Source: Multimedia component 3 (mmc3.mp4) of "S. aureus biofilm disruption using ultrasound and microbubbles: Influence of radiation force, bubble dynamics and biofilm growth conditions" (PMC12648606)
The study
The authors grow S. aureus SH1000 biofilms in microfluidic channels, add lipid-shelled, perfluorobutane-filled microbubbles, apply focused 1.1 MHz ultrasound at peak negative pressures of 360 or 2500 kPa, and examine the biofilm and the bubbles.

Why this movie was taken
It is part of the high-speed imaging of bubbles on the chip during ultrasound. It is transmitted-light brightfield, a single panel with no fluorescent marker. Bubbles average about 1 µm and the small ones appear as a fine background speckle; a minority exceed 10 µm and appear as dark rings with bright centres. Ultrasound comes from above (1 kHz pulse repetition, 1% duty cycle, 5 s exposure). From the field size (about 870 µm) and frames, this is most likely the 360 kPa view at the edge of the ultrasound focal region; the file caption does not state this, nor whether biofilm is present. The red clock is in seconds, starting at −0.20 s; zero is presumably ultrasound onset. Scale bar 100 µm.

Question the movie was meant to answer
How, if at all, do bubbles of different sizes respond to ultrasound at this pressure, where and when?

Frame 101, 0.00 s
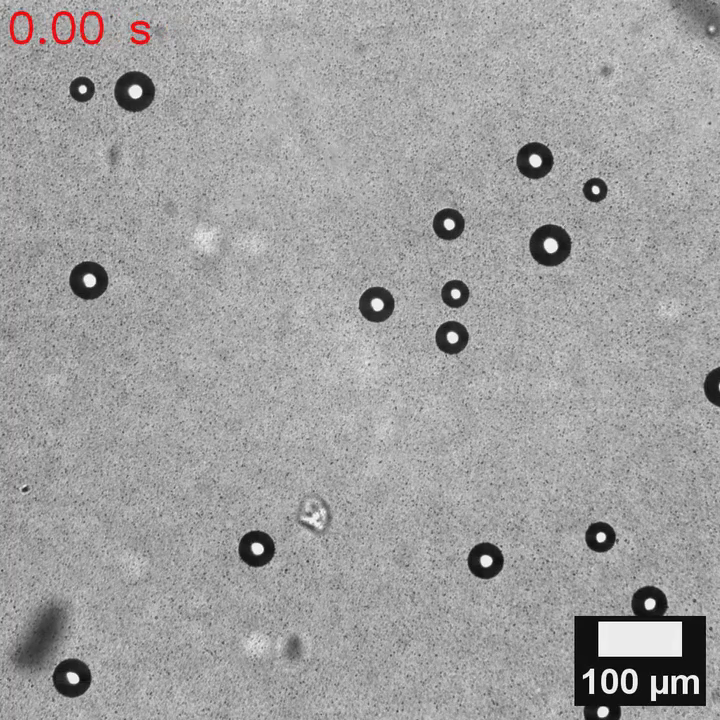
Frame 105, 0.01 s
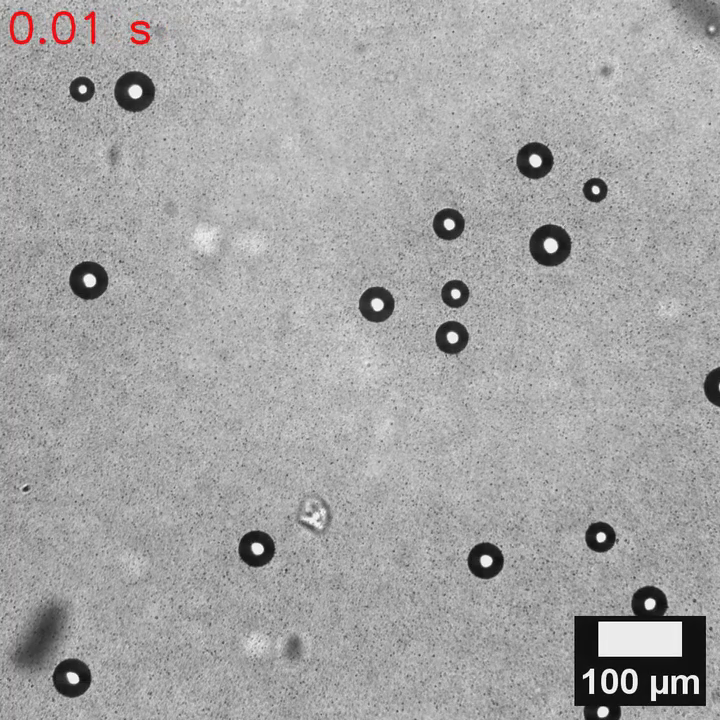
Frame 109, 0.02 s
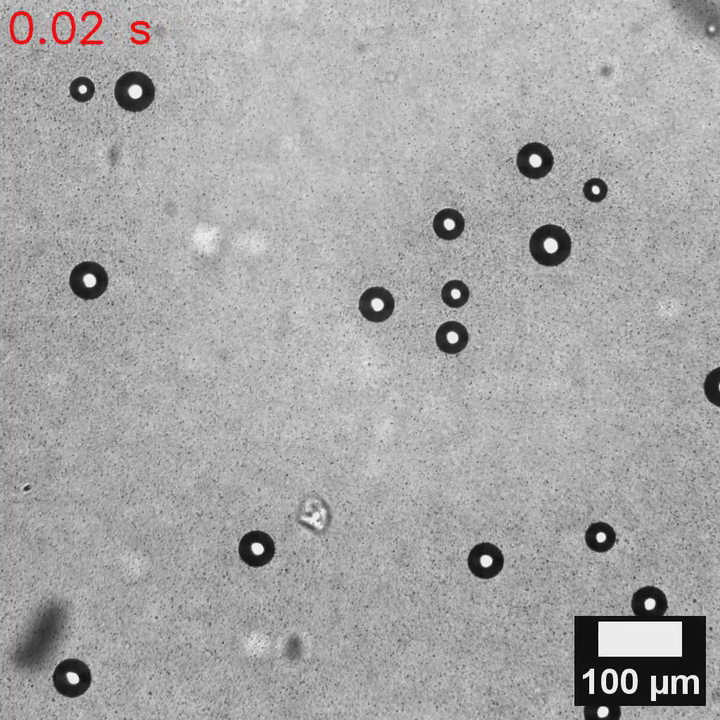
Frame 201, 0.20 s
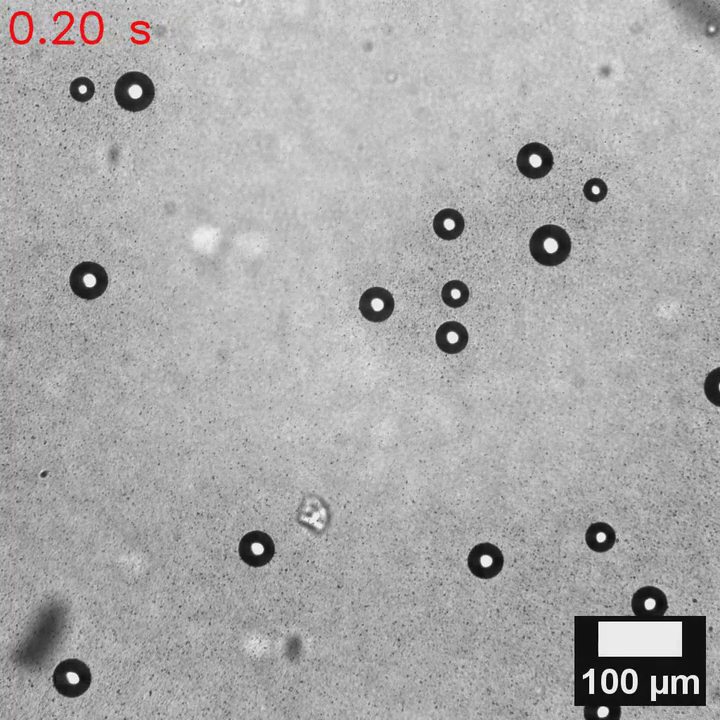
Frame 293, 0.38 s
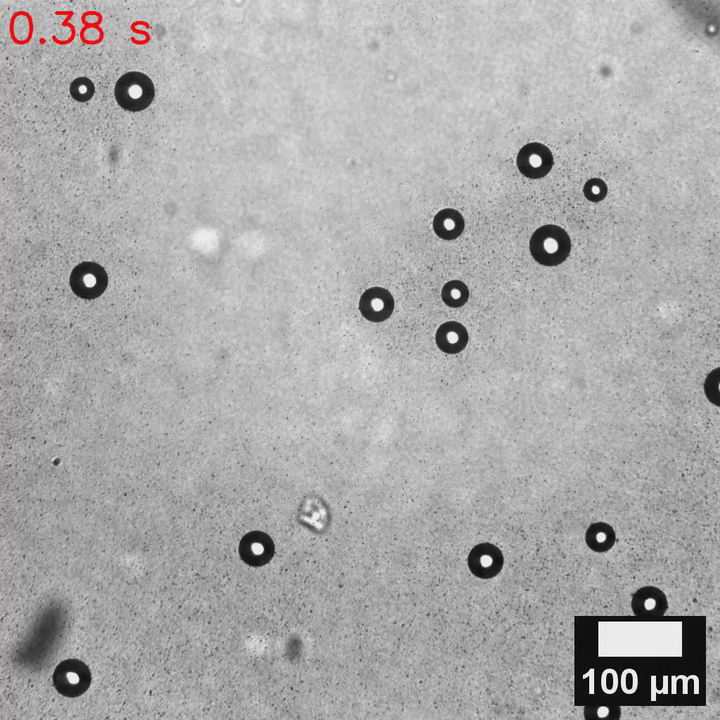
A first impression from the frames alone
Micron-scale bubbles retreat from every large bubble as soon as sound starts, while the large bubbles do not move. Seen: no outward motion before clock zero. Mobile small dots then move away from large bubbles at nearly 20 µm/s, falling to about 7 µm/s by 0.4 s and about 1 µm/s by about 2.2 s, while the large bubbles keep position and diameter. Established: linear theory predicts repulsion between bubbles driven below and above resonance, and about 6 µm is resonant for a free bubble at 1.1 MHz, so these two classes lie on opposite sides. Inference: large bubbles that look inert still organise their neighbours. Most bubble movies show attraction and clustering, so a polydisperse population sorting itself outward is notable. The decay is also unexplained: losing small bubbles should lower attenuation, so weaker repulsion may mean greater distance, gas loss, or survivors growing toward resonance.

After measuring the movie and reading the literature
Large bubbles drive tiny bubbles outward under ultrasound
In one ultrasound movie, tiny bubbles near all 14 measurable stationary large bubbles began moving outward on average when the sound started and slowed within half a second; a second movie with one large bubble agreed, but the cause was not tested.

What was not tested comes first: no inert tracer, second frequency or oscillation phase is available, so the cause is inferred. The motion itself is seen.

The movie shows two bubble classes at 1.1 MHz, most likely 360 kPa: fourteen measurable bubbles of 29–50 µm and a speckle of roughly micron-sized ones. Before sound onset, tracked dots have zero radial velocity. Afterwards mean motion near 14 of 14 large bubbles is outward, though one crowded bubble is weak, while the large bubbles stay within about 0.3 µm. Radial streaks are plain in a time projection. Fitted outflow is about eight null standard deviations above randomly placed sources. Well-tracked dots move at about 50 µm/s at 5–15 µm from the edge, 91% of 148 outward, and about 6 µm/s at 60–100 µm. The all-dot median at 20–35 µm falls from 11 to 4 µm/s by 0.46 s. By 2.2 s the effect is within the random range.

The clock resets because the same recording replays, so the second onset adds nothing. One other movie could be tested, mmc4, with one large bubble: it agrees just after onset but is poorly separated from drift later.

The best explanation is the known secondary Bjerknes force: bubbles driven on opposite sides of resonance repel, and 1.1 MHz lies between the resonances of these two classes. A crude estimate with an assumed shell overlaps the measured speeds. Darker dots move faster within 25 µm, as a size-dependent force predicts, but not clearly beyond it. Large bubbles cluster at 2500 kPa, the expected sign for like pairs. Against it, the distance law is shallower than inverse square, speed does not visibly rise with large-bubble size, and no empty ring forms. Microstreaming fed from out of plane is therefore a serious rival. The decay is not explained by distance alone; gas loss is a guess.

The paper says large bubbles stay put, perhaps oscillating unseen, and that small ones disappear. Fig. 4 and the supplement text neither describe nor plot the outward motion. The nearest papers opened, PMC6187510 and PMC13264341, describe attraction between like bubbles. What remains new is an unreported instance of textbook physics. Better survival of small bubbles beside large ones appears in two of three regions, not the third, and is only a lead.

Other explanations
1) Acoustic microstreaming, outward in the focal plane around wall-resting large bubbles: about 25%. For: out-of-plane feed would explain the absence of a cleared ring; shallower-than-inverse-square decay; no contrast effect beyond 25 µm. Against: contrast effect within 25 µm; steady streaming should not fall 4-fold in 0.4 s while the large bubbles keep their size. Not excluded without inert tracers.
2) Primary radiation force or beam-gradient drift alone: about 4%. A field-wide drift exists but was fitted out, and random layouts give no outflow.
3) Appearance bias from dots leaving focus: about 4%. It cannot make continuous radial streaks but may bias averages.
4) Camera shift, compression or splice artefact: about 1%. Large bubbles do not shift and pre-onset velocity is zero with the same pipeline.
5) Electrostatic or contact repulsion: about 1%; it would not begin at sound onset or reach 40 µm.

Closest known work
Nearest opened: PMC6187510 (passages): primary and secondary Bjerknes forces on coated bubbles near 164 kHz. Same: force family and theory. Differs: similar bubbles below resonance, attraction and aggregation; it cites Garbin et al., bubbles of different diameters positioned by optical tweezers.
PMC13264341 (opened, passages): lipid bubbles at 1.125 MHz in a channel, secondary Bjerknes attraction and wall-'frozen' oscillating bubbles. Same: frequency, immobile but oscillating bubbles. Differs: all below resonance, attraction; no repulsion in the passages read.
PMC10826304 (abstract only): theory of magnitude and direction.
From memory, untested: repulsion across resonance is textbook and pair experiments on sign reversal exist outside this corpus.
What is left as new: only the instance, a micron-bubble population moving away from fixed 29–50 µm bubbles at 1.1 MHz in one field, plus one bubble in a second movie. No open paper showing this was found in title/abstract searches, which is weak evidence of absence.

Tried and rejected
Polar cross-correlation: speeds of about 110 µm/s rejected, because mean subtraction suppresses the zero-shift peak and control points gave spurious peaks of similar size. Second onset as replicate: rejected, same recording. Inverse-square law: not demonstrated. Outward sorting that empties space around large bubbles: not seen. Continued outflow at 2.2 s: not above the random range. Motion in mmc2 and in the 2500 kPa movies: not measured. The attenuation argument about the decay: not testable here.

